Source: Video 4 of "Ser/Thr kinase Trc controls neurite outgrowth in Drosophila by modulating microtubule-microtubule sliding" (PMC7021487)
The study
The authors use cultured Drosophila S2 cells and Drosophila neurons to ask how the transport of microtubules along one another (microtubule sliding) is regulated, and whether the Ser/Thr kinase Tricornered (Trc) has a role in it.

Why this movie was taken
Furry (Fry) is a large protein known to promote Trc kinase activity without changing the amount of Trc, so removing it is a way to lower that activity. Two panels show non-dividing S2 cells: left, control (Ctrl); right, treated with double-stranded RNA against Fry (Fry RNAi). Microtubules carry the photoconvertible tubulin tdEos-αTubulin84b. Before filming, 405 nm light was applied for 5 s to a small circle in the cell; the white signal is the photoconverted tubulin. In these assays cells are plated with cytochalasin D and a low dose of taxol. Spinning disk confocal, one frame per minute; the printed clock runs from 0 to 16 min. Scale bar 10 µm.

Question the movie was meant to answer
How does the photoconverted microtubule population behave over time in control and Fry-depleted cells, and does it differ between them?

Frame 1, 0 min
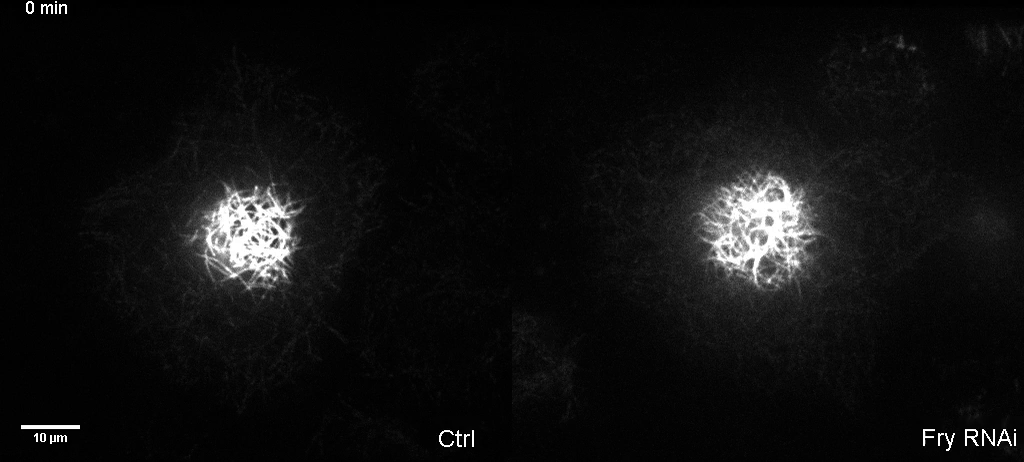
These non-dividing S2 cells hold a dense array of crossing microtubules, and the experiment asks how readily that array is rearranged by microtubules sliding along one another. In other work on S2 cells and young fly neurons, kinesin-1 drives this sliding, using its motor domain and a second microtubule-binding site to move one filament along another [PMC4739764]. The mitotic kinesin-6 Pavarotti restrains it, and Trc is thought to act through that brake. If Fry is needed to keep Trc active, losing Fry should loosen the brake and let marked microtubules disperse faster. Cytochalasin D removes most actin filaments, and low-dose taxol damps polymer turnover, so spreading of marked filaments should mainly report transport rather than disassembly and regrowth.

At the start, both cells have their converted tubulin confined to one central patch, about 17 µm across in the control and 19 µm in the Fry-depleted cell. It is already in polymer: filaments and bundles cross within the patch, and short ends project from its edge. Microtubules elsewhere are nearly dark, with only faint filaments around the patch in both cells. The Fry-depleted cell's filaments curve around rounded gaps, while the control's look straighter. The gaps could be organelles that exclude microtubules or simply the bends of curved filaments, and one cell each cannot tie them to Fry. A single frame shows no motion, so this is the baseline for later spread.

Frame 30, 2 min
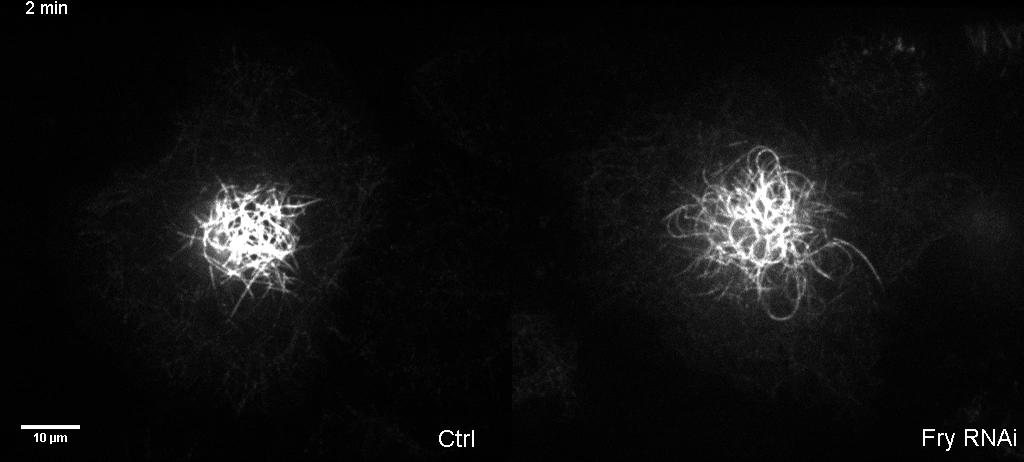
In the Fry-depleted cell, marked microtubules are already being driven out of the converted zone, while the control network barely rearranges. Within the first minute, the Fry-depleted cell sends one long filament or bundle more than 10 µm past the patch edge. That filament then advances little, perhaps because its tip lies near the cell's own edge, while neighbours on several sides bow outward, and one loop visibly enlarges in the second minute. Such loops are expected when a motor pushes along a microtubule whose leading part is held back, so it buckles. Polymer growth is a weaker explanation, since new tubulin would come mostly from the unconverted pool and so be dark.

The control is not static: a few fairly straight ends protrude several micrometres, but its patch stays compact. This fits a loosened brake on kinesin-1 sliding after Fry loss, though neither motor nor brake is visible and this is one cell each.

The rounded gaps in the Fry-depleted cell's core change shape and position from one minute to the next, so many are probably spaces between filaments bent by sliding forces rather than fixed organelles.

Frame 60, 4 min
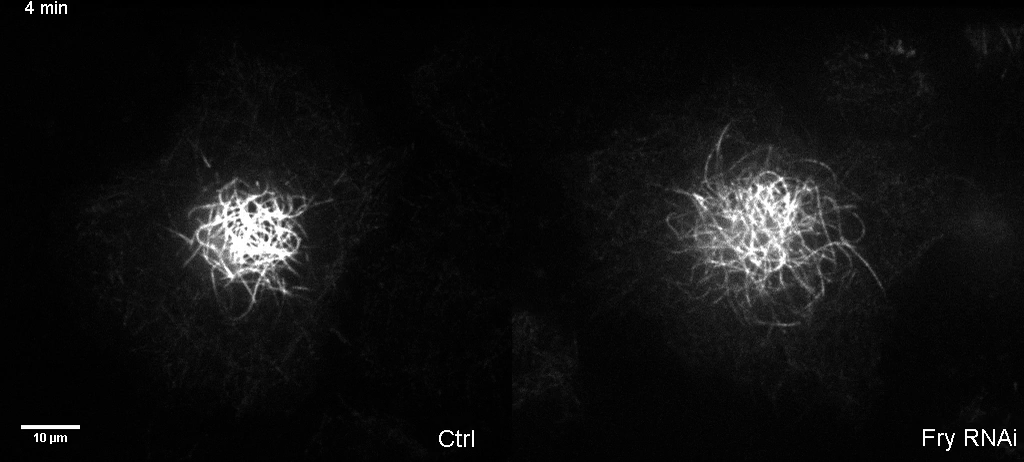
The Fry-depleted cell keeps dispersing its marked microtubules, and the dense core is now loosening as filaments spread into a wider, more open mesh. By 3 min the large loop at its lower edge has opened into a shallow arc, and another long filament has emerged on the opposite side. Both persist at 4 min, as new curves extend around much of the periphery. Such minute-scale loop changes suggest that buckled microtubules are moved or released as sliding forces shift. Yet the first long filament still barely advances, so transport is uneven, perhaps because some filaments are anchored, lack suitable neighbours or have reached the cell's edge.

By 4 min the length of marked filament lying beyond the original patch edge is roughly two to four times greater in the Fry-depleted cell than in the control.

The control is rearranging too: one lower-edge filament now bows outward, and a short marked segment lies about 4 µm outside the patch. That segment continues outward as a faint line, as expected if a microtubule that was mostly outside the converted zone has slid, drawing its marked end out with it. Sliding is therefore probably restrained rather than absent. Its core remains compact, although saturation could hide modest loss.

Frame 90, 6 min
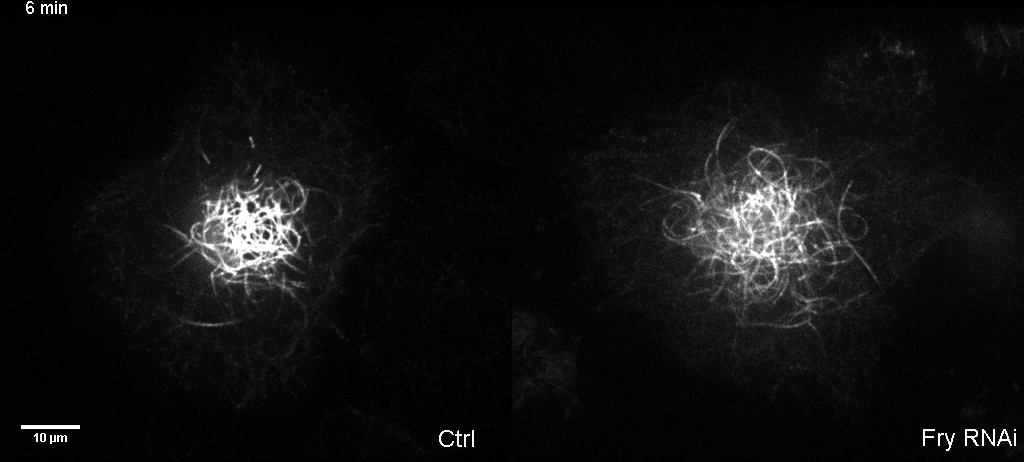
Sliding is now evident in both cells, but it moves far more of the marked network in the Fry-depleted one. There, a straight filament on the far side from the first long one advances about 4 µm between 4 and 5 min and then stops. A small loop at the upper edge swells into a ring several micrometres across between 5 and 6 min, and filaments near the straight one curl into nested hooks, as if still being pushed against a resistance. Around the first long filament, whose tip still does not advance, the bend toward the core disappears by 6 min and a curved stretch lies alongside. Either its rear was repositioned or a neighbour moved in beside it. The core keeps thinning, and the signal it loses is largely matched by a gain around it, so this is redistribution more than bleaching.

In the control, a separate arc lies roughly 7 µm below the patch by 5 min, probably the filament that had bowed outward, and short marked pieces lie a similar distance out on the opposite side. Marked pieces apart from the core suggest whole filaments being carried, since growth would add mostly dark tubulin. One piece still runs on into a faint line, so it is probably the marked stretch of a longer microtubule, not a broken fragment. Most control filaments nevertheless stay in the compact core, so the brake probably limits how many move rather than abolishing sliding.

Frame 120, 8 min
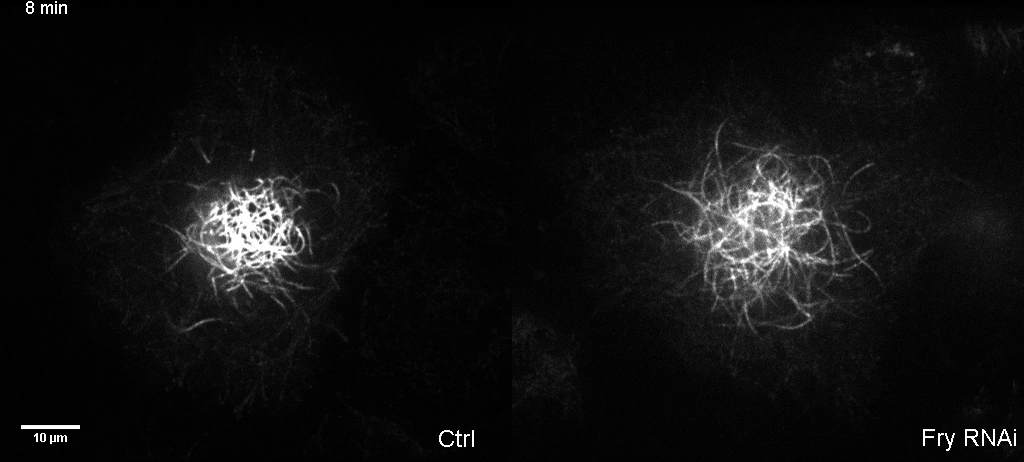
Over these two minutes, the Fry-depleted cell mainly reworks microtubules it has already dispersed. More filament fills the mesh, but its outermost reach stays near 36 µm. The ring that had swelled by 6 min tightens within a minute, and the closed loop beneath the long filament breaks into wavy stretches before a filament projects outward there at 8 min. On the far side, a straight filament bends while its tip hardly advances. Loops that enlarge, shrink and open suggest changing pushing forces and attachments rather than steady outward flow. By 8 min, core filaments surround larger gaps and several converge on one bright point; this could be bundling or chance overlap, and a focus shift may sharpen it.

The control still holds most marked filaments in its compact core. Its detached arc appears several micrometres sideways at 7 min, while a shorter arc lies near the original site at 8 min, indicating either reversal or different filaments. One short piece moves about 2 µm back toward the core, so the few mobile filaments are not simply driven outward.

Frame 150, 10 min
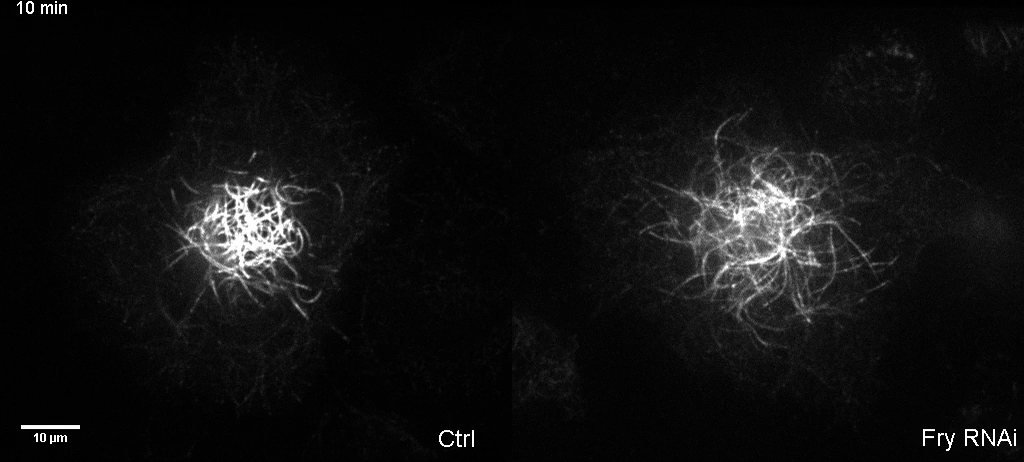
The Fry-depleted cell is extending its reach again, with marked filaments spanning about 42 µm by 10 min against 36 µm at 8 min. Beyond the first long filament's side of the core, a short outer piece moves about 6 µm farther out by 9 min, then is barely traceable. Nearby filaments end as straighter tips past their earlier hooks, while the loop at the lower edge gives way to separate curved ends. The long upper filament, whose tip had stayed put since 3 min, bends over and its tip shifts about 5 µm between 9 and 10 min, as if pushing from behind had built up against a hold. The bright convergence point stays in place for these two minutes, favouring a bundle or attachment over chance overlap.

The control's mobile filaments can move comparably: the detached arc shifts several micrometres and bends by 9 min, then nearly fades, probably out of focus. A small loop and a hook a few micrometres across form along the right side of the core by 10 min, while a loop on the opposite edge, present since 4 min, stays. Its core nevertheless stays compact. This supports Fry loss increasing how many microtubules slide more than switching sliding on, though motor speed is not measured here.

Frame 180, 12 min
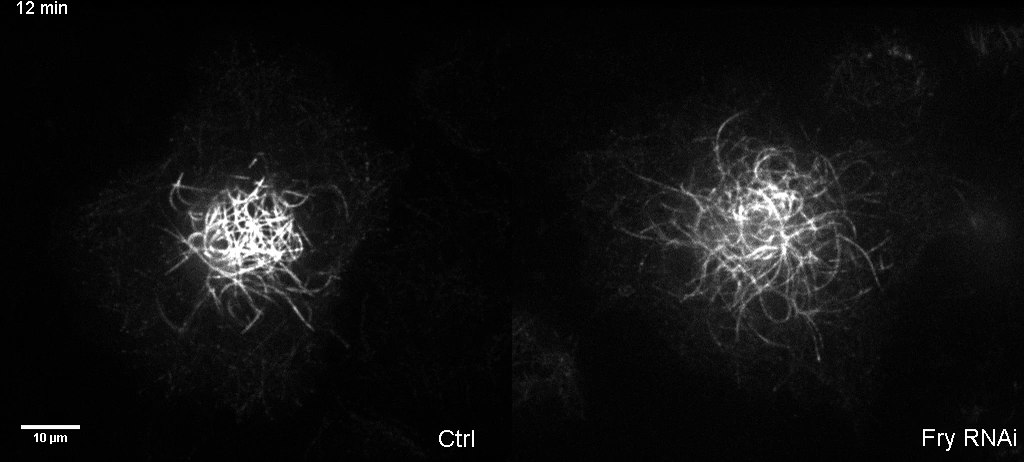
The control cell is now exporting more of its marked microtubules, though its core still holds most of them. Short pieces at the upper left give way by 11 min to a hooked filament with a straight tip beside it by 12 min, and several curved ends fan from the lower edge. One straight filament there advances about 2 µm in the first minute, then stalls. Inside the core, filaments curl around a small gap, which suggests buckling among neighbours that cannot leave. The detached arc is visible again near its 10 min position, so its fading was probably a focus change.

The Fry-depleted cell keeps reshaping its wider mesh: a lower filament reaches roughly 6 µm past the earlier tips, a loop forms beside it, and the straight ends to the right become curved. Its convergence point blurs, so any attachment there may be temporary, although the plane may have shifted. The difference remains large, but it looks increasingly like one of extent and rate.

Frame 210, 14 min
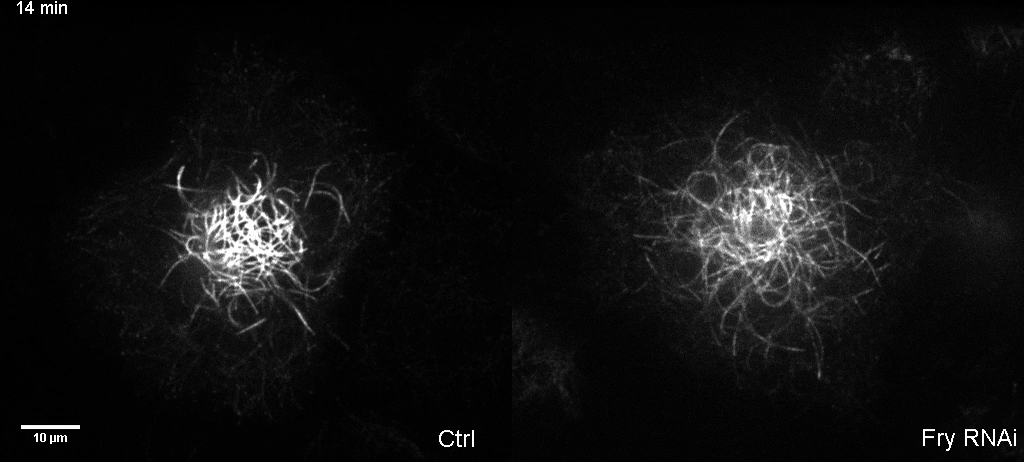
The Fry-depleted cell continues to push and bend microtubules across its wider mesh, but individual filaments move in short bouts. The lowest filament advances about 2.5 µm by 13 min and then stops, while a neighbouring arc barely moves at first and gains about 2 µm in the second minute. The ring near the top opens, the lower loop shrinks toward the core, and a new loop about 5 µm across appears at the upper left. This stop-start motion suggests that each filament's local contacts or holds set its timing. Filaments now border a wider gap in the core. The convergence point can still be followed at 13 min before fading, so its earlier blurring was not lasting release.

The control also keeps losing filaments to its periphery: from 13 min a second filament lies beside a curved one at the upper right, away from the earlier detached arc, and curved ends fan from the core's upper edge. Below, two outer segments appear separated from the core by 14 min while their tips hardly move, so breakage or focus could explain the gap better than outward sliding. Most marked polymer still stays in the core.

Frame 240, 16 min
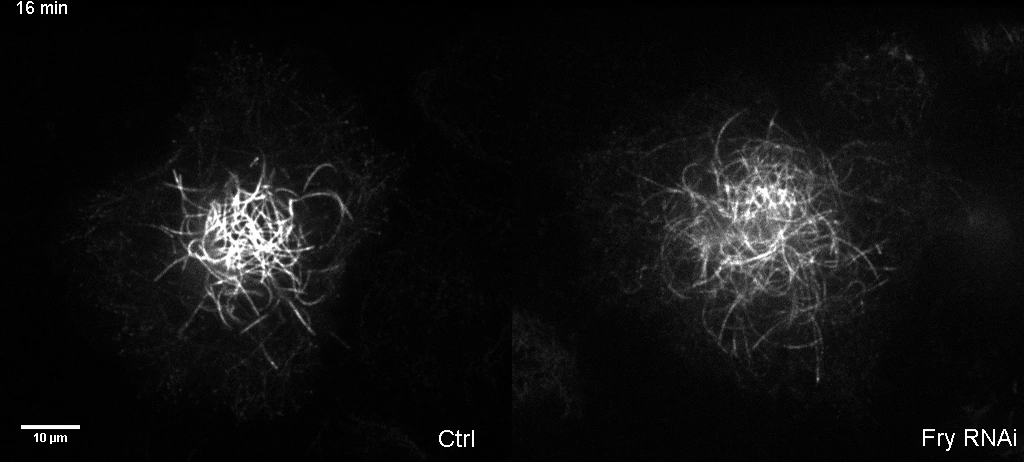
The control cell is still losing single microtubules from a core that keeps most of its marked polymer. Below it, a filament not visible at 14 min appears about 10 µm beyond the core by 15 min, then its tip moves some 2 µm farther out; sliding fits, though its first appearance could be a focus change. The right-hand arc reaches a few micrometres farther, then pulls back and lies against a kinked filament at the core's edge, while two straight lower segments stay put.

The Fry-depleted cell reshapes its mesh with little net expansion: the upper-left loop opens, the lower loop disappears, and the lowest tip barely moves.

By the end, its marked filaments span roughly 40 µm and the control's outermost ones about 34 µm, so the cells now differ less in reach than in how thinly the marked network is spread: the control still has a bright core about 17 µm across, while the Fry-depleted core has thinned into the mesh. The control has partly caught up, because its release went on steadily while the Fry-depleted cell's slowed. This supports Fry normally restraining sliding, probably through Trc activity and the Pavarotti brake. One cell each cannot establish that, and neither protein is seen.

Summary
In these cells, motors move microtubules along one another. Other work assigns this sliding to kinesin-1 [PMC4739764], restrained by Pavarotti; Fry is thought to support the brake through Trc. Photoconversion marked microtubules in a central patch at 0 min, about 17 µm wide in the control and 19 µm in the Fry-depleted cell, so their later spread mainly reports transport.

The Fry-depleted cell had pushed a long filament out by 1 min, and by 4 min its patch had become an open mesh with arcs around most of its edge. From 6 to 10 min loops swelled, tightened and opened, as expected when pushed filaments meet resistance. Later filaments moved in short bouts, including the lowest one at 12–13 min, and the core kept thinning to 16 min. Its release was fastest in the first 2–3 min and then slowed.

The control cell kept a compact core of about 17 µm throughout. It released single filaments at a fairly steady pace, few at first and adding up to a visible fringe from 12 min, so sliding was limited rather than absent.

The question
The marked microtubules dispersed much sooner in the Fry-depleted cell. At 4 min, two to four times more marked filament length lay outside its original patch than in the control. The 4 and 8 min frames show this best. By 16 min the outer spans are closer, about 40 against 34 µm, and the control has partly caught up; counting only the brightest filaments, it has released as much. What still differs then is the core, dense in the control and diffuse after Fry depletion.

The movie answers the question partly. It shows the contrast in one cell each, without measuring variation or motor speed. Variation matters: the control cell in another movie of this study also lost marked microtubules from its zone over 16 min, to about the same degree as this control. It does not show that Trc, Pavarotti or kinesin-1 is responsible. Saturation hides part of the core's loss in both cells, while total signal hardly falls, so bleaching is a smaller concern.

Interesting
1. The Fry-depleted cell forms loops that enlarge, tighten and open within minutes (5–8 min, 13–16 min). Pushing against temporary attachments could buckle filaments. I am fairly confident of the shape changes, less of the cause. Depleting kinesin-1 alongside Fry, with marks along single filaments, would test it.

2. Long filaments in that cell shoot out and then stop. The first keeps its tip within about 2 µm of the same place from 1 to 16 min, close to the cell's edge, so it may simply have run out of room. The upper one holds from 3 to 9 min, shifts about 5 µm by 10 min as it bends, and holds again short of the edge, which suggests a temporary anchor or too few sliding partners. Confidence is moderate, since few filaments are followed. A membrane marker, or cutting a stalled filament with a laser, could separate these.

3. The control releases a mobile minority steadily from a persistent core, whereas the Fry-depleted cell releases early and then slows. The brake may set how often a filament is freed, perhaps through local crosslinking, or some filaments may simply be freer at the patch edge. I am confident of the pattern and unsure of the cause. Imaging tagged Pavarotti with converted microtubules could show whether mobile filaments carry less of it.

